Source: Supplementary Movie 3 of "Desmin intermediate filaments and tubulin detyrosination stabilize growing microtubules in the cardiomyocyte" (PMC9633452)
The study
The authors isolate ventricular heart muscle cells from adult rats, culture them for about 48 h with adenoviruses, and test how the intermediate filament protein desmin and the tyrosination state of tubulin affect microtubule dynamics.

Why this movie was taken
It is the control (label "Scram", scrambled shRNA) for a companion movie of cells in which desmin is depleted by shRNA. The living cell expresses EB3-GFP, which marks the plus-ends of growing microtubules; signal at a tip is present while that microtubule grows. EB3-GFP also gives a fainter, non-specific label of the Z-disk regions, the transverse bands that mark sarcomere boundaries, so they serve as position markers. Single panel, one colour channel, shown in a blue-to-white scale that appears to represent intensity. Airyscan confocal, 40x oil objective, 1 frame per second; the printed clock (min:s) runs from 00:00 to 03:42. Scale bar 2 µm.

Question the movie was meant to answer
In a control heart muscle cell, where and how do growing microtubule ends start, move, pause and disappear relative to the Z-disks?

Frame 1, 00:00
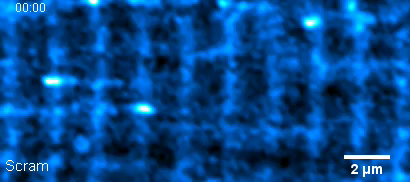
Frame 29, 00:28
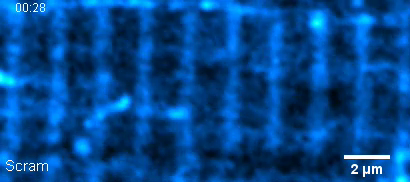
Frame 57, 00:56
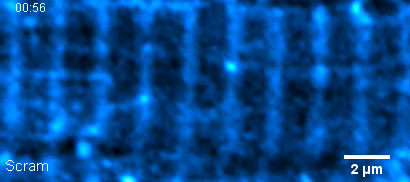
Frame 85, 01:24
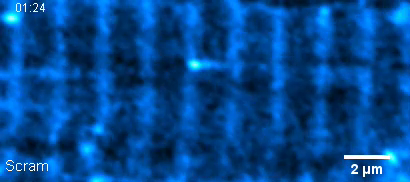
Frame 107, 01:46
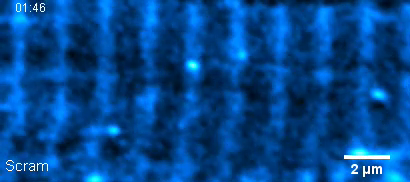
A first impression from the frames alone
One short bent segment carries EB3 at both ends, and the ends grow apart at unequal speeds. Seen: EB3 appears on a bent segment at the third Z-disk by about 00:14. Two spots then separate, joined by a faint curved lattice, one faster and brighter (about 0.06 µm/s in the notes) and one slower and weaker (about 0.025 µm/s). Established: EB proteins can mark slowly growing free minus-ends as well as plus-ends in purified systems. Inference: this could be a severed or newly nucleated microtubule growing at both ends, two oppositely oriented microtubules from one Z-disk site, or a branch off the lattice already passing there. The slow end later speeds up to about 0.06 µm/s, which argues against a simple minus-end.

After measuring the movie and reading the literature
Two growing tips leave one Z-disk oppositely
In one event in one cultured heart muscle cell, two growing microtubule tips move away from the same sarcomere boundary in opposite directions, most likely as two ordinary microtubules and not as one filament growing at both ends.

The deciding tests cannot be run on this movie: microtubule polarity, a minus-end marker, continuity of the joining lattice, and depth. The one test of a shared origin that could be run did not support it: over six movies, opposed tips starting near each other number 8 against 8.9 expected from shuffled start times (P = 0.69). That test was tuned to recover the known pair and is exploratory.

What is seen is one event in one control cell. From about frames 13-14 two EB3 spots flank the third Z-disk and move apart, giving a clean V in a kymograph. Their separation grows from 0.96 µm at frame 13 to 3.07 µm at frame 43. The left moves at 0.026 µm/s until frame 38, then at 0.042 (0.057 by two-dimensional positions); the right averages 0.048 after a slow start. Each has a sharp outer edge and a tail toward the Z-disk, and signal on each arm rises only when the tip arrives. Both are outward-moving tips.

'One short segment' does not hold up. The two spots were never seen as one, and the bridge was equally bright at frames 1-12, before the event. An earlier comet's trail shares the row.

Some measurements favour one filament: the near-simultaneous start, 24 s of unequal speed with the left end below the movie's lower quartile, and a trail joining the left tip to the Z-disk. Against it, the left end later reaches ordinary speed (median 0.042 µm/s over 13 tracks; two were slower on average than its slow phase), and the right end also began slowly. In both look-alikes I inspected, in MOESM9 and MOESM5, antiparallel comets crossing produced the same bar with a spot at each end. No verified repeat was found in five other movies.

I therefore read this as two plus-ends of separate microtubules pointing opposite ways (about 92%, inferred). Whether they share an initiation site is open, about 45%: a third spot at the same region argues for it, the chance count against it. Nucleation, rescue and any Golgi outpost are untested.

The paper reports that initiations cluster at Z-disks and suggests Golgi outposts; its Figs 1, 2 and 4 show no opposed pair. Skeletal-muscle work already describes Golgi-element nucleation, bidirectional growth and comets with abrupt speed changes (PMC6759837). What remains new is a single cardiac example. A single microtubule growing at both ends stays possible at about 4%.

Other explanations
1) One severed or newly nucleated microtubule growing at both ends (about 5%). For: unequal speeds for 24 s, near-simultaneous start, joining signal. Against: the slow end accelerates to plus-end speed, bridge predates the event, tips never closer than ~1 µm, right end started slowly too. Untested: minus-end marker, severing enzyme.
2) Two independent microtubules with no common site (about half of the best explanation's share). For: chance predicts as many pairs as found; right tip follows the earlier comet's row before bending off; entry from another focal plane cannot be excluded. Against: third spot at the same region.
3) Branch off the earlier comet's lattice (about 2%). For: right tip leaves that row at an angle. Against: left tip points backward and starts off the row (y~121 vs 108). Untested.
4) Artefact of smoothing, drift or display (about 1%). Against: clean two-arm kymograph with near-stationary Z-disks.

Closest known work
PMC6759837 (opened passages) is nearest: in mouse skeletal fibres EB3-marked microtubules nucleated on static Golgi elements grow bidirectionally along existing microtubules, and comets speed up and slow down abruptly. Differs: skeletal muscle. It cites Oddoux et al. 2013 for this; my attempt to open that paper by a recalled id failed. PMC9633452 (opened, source): Z-disk initiation in the same cells, attributed to Golgi outposts; opposed pairs not described. What is left as new: only one cardiac example of an opposed pair, at chance frequency. Abstract only, not opened: PMC7725499 (Golgi and nuclear-envelope MTOC activity in rat cardiomyocytes), PMC10940162 (CAMSAPs and minus ends), PMC13229199 (spastin damage sites recruit EB1).

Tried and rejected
Band-projected kymographs suggested V-shaped origins in MOESM5; frame views showed comets starting microns apart or merged by projection. A strict tracker found 0 pairs in the main movie, missing the known one because its right arm was picked up only at f29; in MOESM9 it found 1 (the crossing pair). That run is not used as a negative. Windows and threshold were then relaxed until the known pair was recovered, so this test is tuned on the case and exploratory. It also counts broken tracks as new starts and shuffles times, keeping positions, so it tests timing, not spatial clustering. Right-arm kymograph tracking slips back after ~f44 and was not used there.

